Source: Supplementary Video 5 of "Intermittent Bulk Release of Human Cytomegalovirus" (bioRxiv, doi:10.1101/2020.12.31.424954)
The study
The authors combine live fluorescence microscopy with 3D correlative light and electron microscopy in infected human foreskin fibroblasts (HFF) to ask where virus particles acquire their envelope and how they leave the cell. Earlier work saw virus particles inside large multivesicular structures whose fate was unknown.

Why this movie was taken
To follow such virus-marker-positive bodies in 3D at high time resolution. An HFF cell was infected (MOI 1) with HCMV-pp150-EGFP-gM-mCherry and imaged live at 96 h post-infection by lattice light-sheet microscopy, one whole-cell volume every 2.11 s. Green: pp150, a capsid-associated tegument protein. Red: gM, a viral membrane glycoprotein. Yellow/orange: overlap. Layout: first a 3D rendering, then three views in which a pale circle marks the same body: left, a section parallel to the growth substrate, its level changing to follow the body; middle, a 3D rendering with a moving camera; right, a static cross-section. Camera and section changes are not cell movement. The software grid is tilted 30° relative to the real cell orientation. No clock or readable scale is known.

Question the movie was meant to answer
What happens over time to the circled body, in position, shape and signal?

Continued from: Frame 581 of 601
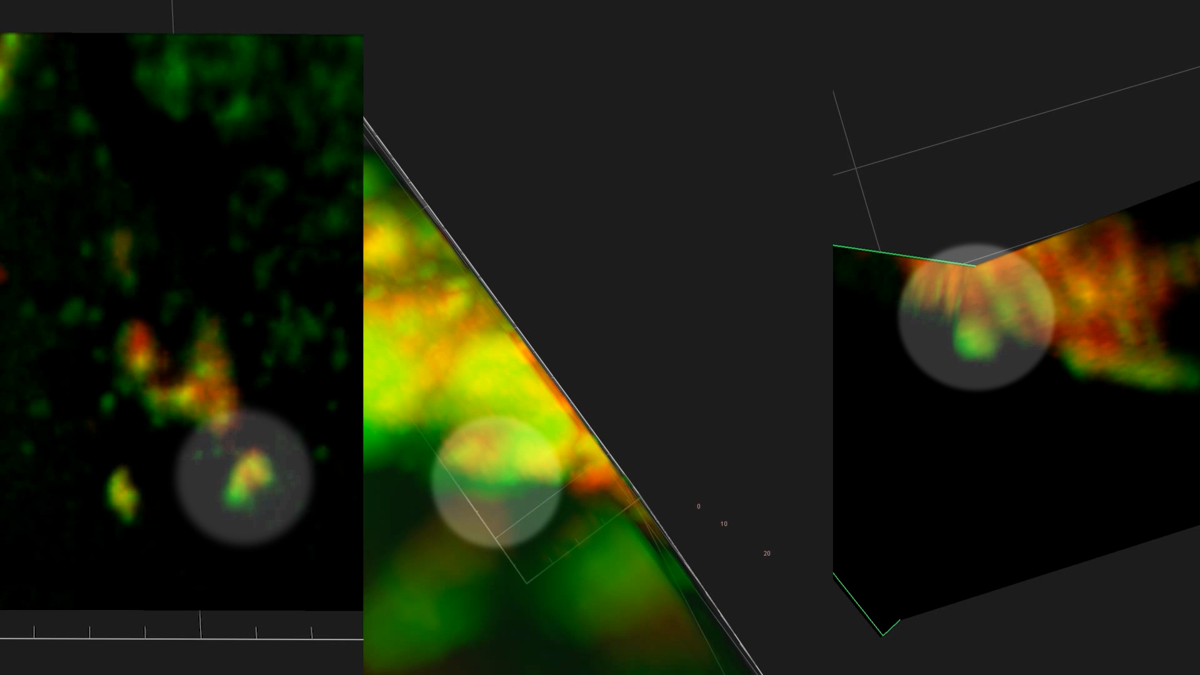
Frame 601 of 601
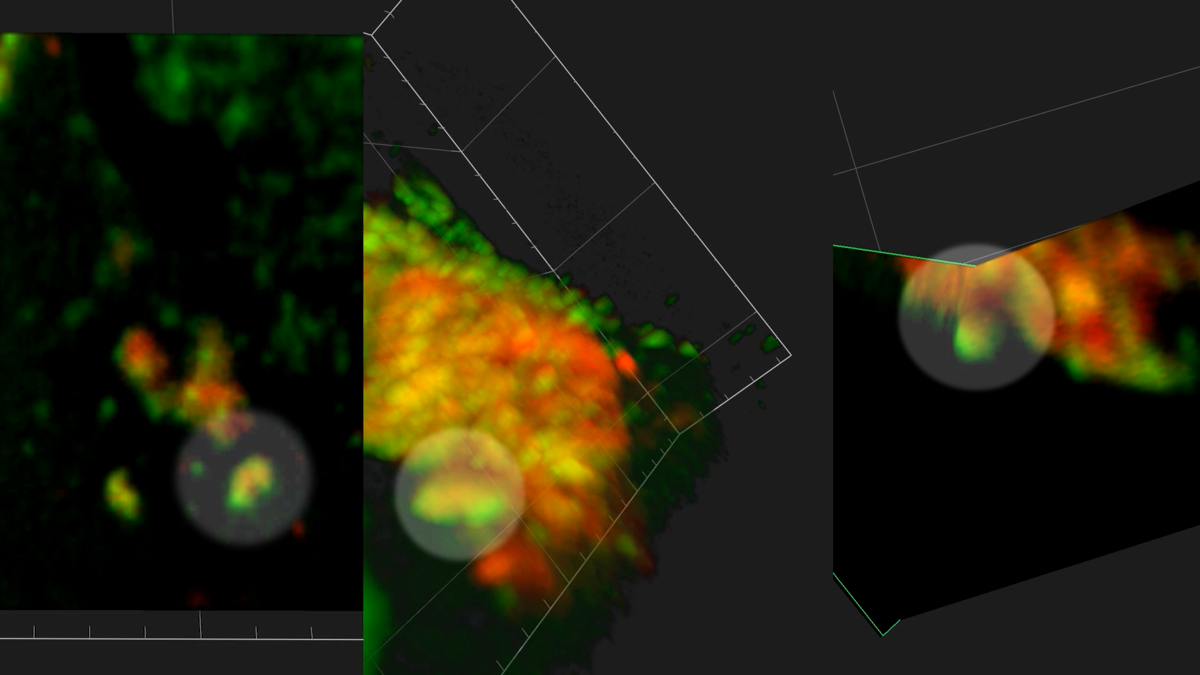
The circled body ends the movie parked near the cell surface with its virus cargo still clustered. In the section following it, the body becomes somewhat less elongated, but its area and its pp150-dominated end persist. The knob in cross-section stays at nearly the same depth, rich in pp150 with some gM. As the view pulls back, the body reads as a discrete dual-marker structure on the compartment's edge, its pp150-richer rim facing away.

Over the whole movie, the body left the crowded compartment after one brief back-step, drifted unevenly toward the surface and stopped, as expected of a multivesicular body delivered to the plasma membrane. Lasting brightness does not argue against release, because virions let out together could stay stuck to the membrane as an equally bright, immobile cluster. The later lasting loss of gM relative to pp150 in the cross-section makes fusion with the membrane more plausible, but the body's core in the following section keeps both markers. With no membrane marker, a docked, full body and an emptied one with its particles retained outside cannot be told apart; correlative electron microscopy could do so.

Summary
Four days after infection, this fibroblast maintains a gM-rich assembly compartment beside its nucleus, with pp150 spots among the membranes where capsids probably gain envelopes. At frames 1–171, large gM-rich bodies moved, paired, reversed and separated around this stable hub, probably on microtubules, while many small pp150 spots held their places, perhaps attached to the surface. Two dual-marker bodies became distinct inside the compartment by about 155, and one was circled from about 177. It stepped back briefly at about 213–221, returned, then drifted unevenly toward the nearby cell face and stopped by about 365. A second dual-marker body appeared near it at about 395. After about 427 a gap partly separated the circled body from the compartment, and between about 475 and 530 its outer end in cross-section became a pp150-dominated knob that persisted to 601. The sections repeat images from about 515, advancing roughly once per three frames, so playback slows and the last part covers only about a minute. If no volumes were skipped, the whole movie spans very roughly 10–19 minutes; frame numbers are the safer times.

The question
The movie answers it partly. In position, the circled body moves from the crowded compartment to near the cell surface (about 225–365) and then stays there. In shape, it alternates between rounded and elongated but remains one compact cluster. In signal, both markers persist in the following section, dimming modestly late on, while in the fixed cross-section the outer part loses about two fifths of its gM but little pp150 and stays that way. The authors' video legend reads this as a multivesicular body crossing the cytoplasm and fusing with the plasma membrane, its contents then being released. The path, the stop and the loss of gM fit that reading. No fusion moment, membrane opening or spreading cargo is resolved, so from the images alone release is plausible but unproven. In the companion long time-lapse (Video 6), clusters bearing virus markers stay on the substrate after the cell moves away, so released virus can remain as an immobile cluster.

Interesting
First, the knob loses gM relative to pp150 (display ratio about 1.25 to 0.8) while the nearby compartment's ratio hardly changes, so bleaching alone is a poor explanation. If the body fused, gM in its limiting membrane could disperse while virions stayed put. Confidence is low to moderate, because the core's ratio in the following section changes little and a gM-rich part may have left the fixed plane. Marker ratios measured in 3D, with a plasma-membrane dye or pH-sensitive luminal reporter, would test this.

Second, the second dual-marker body appears within about two frames at 395, while the section level is nearly constant, then rounds up and persists to 601. Carriers may share a preferred delivery site. Confidence is low from one pair; mapping many arrivals against cortical actin, microtubules and adhesions, compared with random positions, would test it.

Third, peripheral gM-rich bodies with little pp150 move and reverse, whereas the circled dual-marker body mostly drifts slowly, with one short reversal and pauses, and then stops. In HCMV-infected cells microtubules radiate from an organizing centre in the compartment [PMC3447744], so cargo load may change motor use or tethering. Confidence is low, since crowding also differs; tracking both classes, with nocodazole or dynein inhibition, would help.

